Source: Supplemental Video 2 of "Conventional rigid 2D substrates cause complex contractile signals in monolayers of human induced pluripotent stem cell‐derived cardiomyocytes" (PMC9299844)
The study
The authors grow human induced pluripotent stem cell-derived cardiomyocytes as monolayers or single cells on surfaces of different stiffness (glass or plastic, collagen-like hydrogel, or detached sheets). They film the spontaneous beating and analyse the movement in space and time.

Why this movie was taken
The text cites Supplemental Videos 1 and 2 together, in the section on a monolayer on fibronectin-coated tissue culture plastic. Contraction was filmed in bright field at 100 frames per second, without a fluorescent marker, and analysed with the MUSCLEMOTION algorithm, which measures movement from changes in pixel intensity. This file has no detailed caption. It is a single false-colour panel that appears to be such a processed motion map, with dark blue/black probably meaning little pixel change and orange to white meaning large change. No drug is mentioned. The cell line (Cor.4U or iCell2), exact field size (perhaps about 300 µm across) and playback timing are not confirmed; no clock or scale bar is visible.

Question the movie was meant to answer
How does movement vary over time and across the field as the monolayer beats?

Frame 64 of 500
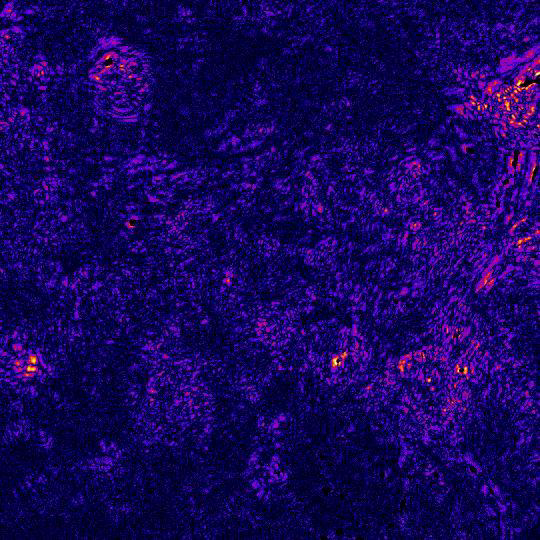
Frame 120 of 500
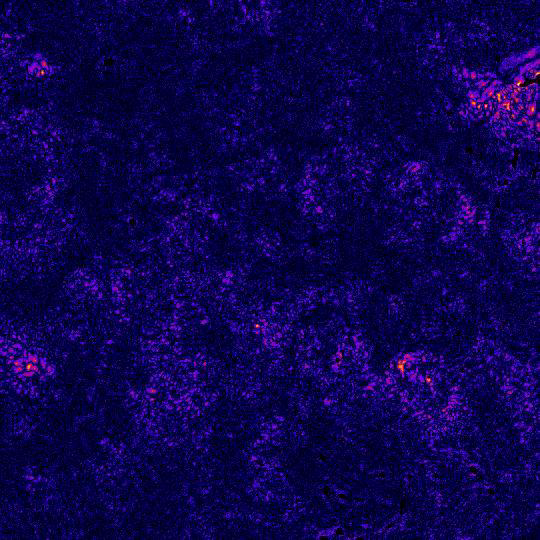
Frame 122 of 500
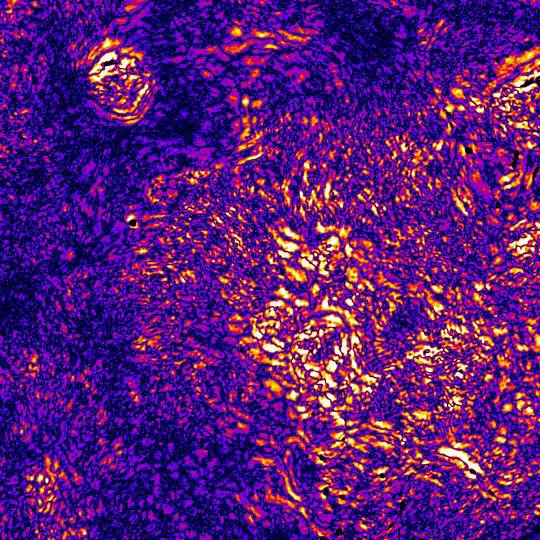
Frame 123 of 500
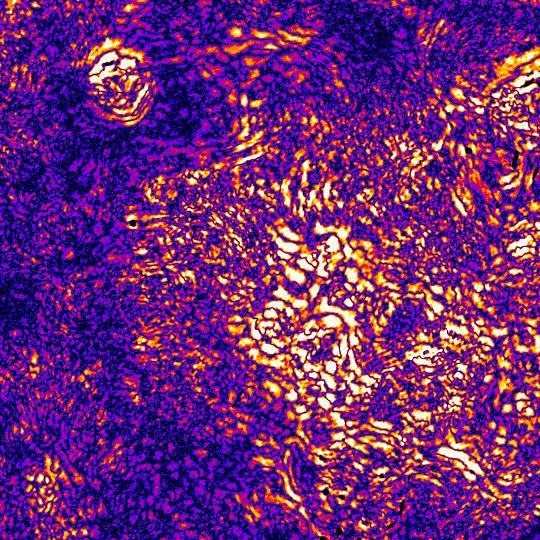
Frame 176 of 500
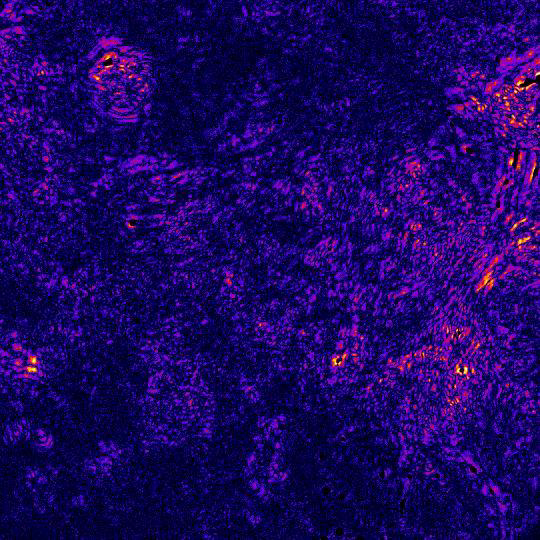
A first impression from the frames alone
The axis of movement appears to rotate within each beat, so cells do not retrace one line. In the close-ups, early-systolic patches at the upper right and along the lower edge are mostly elongated side to side (frames 123-129, 243, 359). Later in the same beat the same tissue shows oblique or near-vertical streaks (frames 143-172, 257-286, 371-411). A small-displacement difference image is strongest for edges lying across the motion, so streaks tend to run perpendicular to the movement. Fixed cell alignment alone cannot change streak direction in the same cells. The inference is that local displacement swings from roughly top-bottom toward oblique or sideways, and that the contraction and return paths form a loop. That would mean the dominant pulling neighbours change during one beat. The notes describe a changed fine pattern but not directional information in it. Large displacements beyond the grain size weaken the perpendicular rule.

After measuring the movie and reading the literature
Beating heart-cell sheet returns by another path
In one film of a beating sheet of human stem-cell-derived heart cells on plastic, nearly all patches did not go back through the image states they passed on the way out, and in about half of them the motion pattern turned by more than 45 degrees, probably because the direction of pull swings sideways within each beat.

The decisive test, tracking on the raw bright-field film, cannot be run: both files are absolute-difference maps of one recording. There is no independent repeat and no soft-substrate control.

A patch in a heart-cell sheet is pulled by its own sarcomeres, its neighbours and its anchors. If all rose and fell together it would go out and back along one line. The first reader thought it does not, because streaks in the map change direction within a beat.

The streaks do change. At matched amplitude they turn by more than 45 degrees in 17 of 36 tiles: 12 of 18 on the right, 5 of 18 on the left. The other 19 turn less. The change within the rise or the fall alone is 4-10 degrees, and four beats agree. Synthetic motion on a fixed axis keeps a constant streak angle, so amplitude is not the cause.

A second test ignores streaks. If the path were retraced, each rising frame should reappear among the slowly changing returning frames. Three frames after onset the best match is 0.30, against 0.93 for the neighbouring frame and 0.96 for the same phase in other beats; 77 of 81 tiles fail to retrace in all four beats. One frame after onset, where signal is small, only 23 of 81 fail. The effect is field-wide, not confined to the right half as first described. An earlier version of this test was partly weakened by coarse sampling of the rise.

Sideways swing is inferred, at 0.75. Simulated refocusing also breaks retracing, and can turn streaks by about 30 degrees in isotropic texture, but then leaves almost no streak coherence; it did not reproduce the right-half combination. Joint fits of texture and path prefer two dimensions in 5 of 5 central/right tiles, while 8 of 8 simulated lines stay straight. But a near-straight upper-left tile also gains slightly, and different starts give different paths. Direction, size and loop area are undetermined. Changing dominant neighbours as cause is untested; drag from outside the field would look alike.

The source paper (Figs 5, 6, 7 and 13 viewed) reports scalar multi-peaked motion, a centre that seems to contract twice, and a one-dimensional tug-of-war model. I found no direction measurement; MUSCLEMOTION lacks vectors. The nearest opened paper, PMC7511828, already shows different origins and directions of contraction and relaxation in such sheets. What remains new is modest: the same tissue, within one unpaced beat, follows a different return path. It is a natural two-dimensional extension of the authors' idea, worth checking on raw films.

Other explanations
1. Thickening or refocus with its own timing on a straight lateral path (0.2 as main cause; some contribution likely). Simulated: it DOES break retracing (match 0.47-0.66 when blur dominates), so non-retracing alone does not prove lateral rotation. On isotropic texture a blur-dominated return also turns streaks by a median 31-33 deg (38-46% of runs >45 deg), but leaves coherence of only 0.03; on elongated texture the turn is 2-12 deg with coherence 0.19-0.49. The right-half combination, median 59 deg with late coherence about 0.1-0.4 and a shared axis, was not reproduced. The blur model is crude. 
2. Amplitude, texture or saturation: rejected for the turn by amplitude matching and within-branch stability; 0.03. 
3. Coarse sampling of the fast rise: real for the first version of the retracing test, removed by the reverse test with neighbour control; 0.02. 
4. Drift of rest frame: slow drift exists, but phase matches between beats are 0.93-0.97; 0.01. 
5. Passive drag from outside the field instead of local neighbours changing dominance: would also produce real in-plane rotation; about 0.35 among causes, not separable. 
6. Codec or approximate colour decoding (LUT residual about 22): sum-of-RGB and decoded maps both used; 0.02.

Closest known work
Nearest: PMC7511828 (opened): motion vectors in hiPSC-CM sheets; contraction and relaxation start in different places, direction histograms depend on pacing site, the centre may be passively stretched. What is left as new is only the same-tissue, within-beat turn and non-retraced path in an unpaced sheet on plastic, for which I found no report in the passages read. PMC3984432 (opened): single iPSC-CMs without a main contraction axis; radial/tangential signals; no loop found. PMC6895104 (opened): DIC strain in CM tissue, opposing shear likened to twist; no trajectory loop found. PMC5805275 (opened): MUSCLEMOTION lacks vector orientation. PMC5387404 (abstract only): contraction trajectory of whole heart in situ. Older motion-vector papers (e.g. Hayakawa 2012, cited) were not opened and could contain it.

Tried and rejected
Hoped S1 was the raw film; it is the same motion map. Rejected: amplitude-only, drift and coarse-sampling explanations. Rejected as my own evidence: absolute direction and signed loop area from blind reconstruction, and the idea that non-retracing is confined to the right half (a check shows it field-wide). Other standard colour maps fitted worse than Fire.

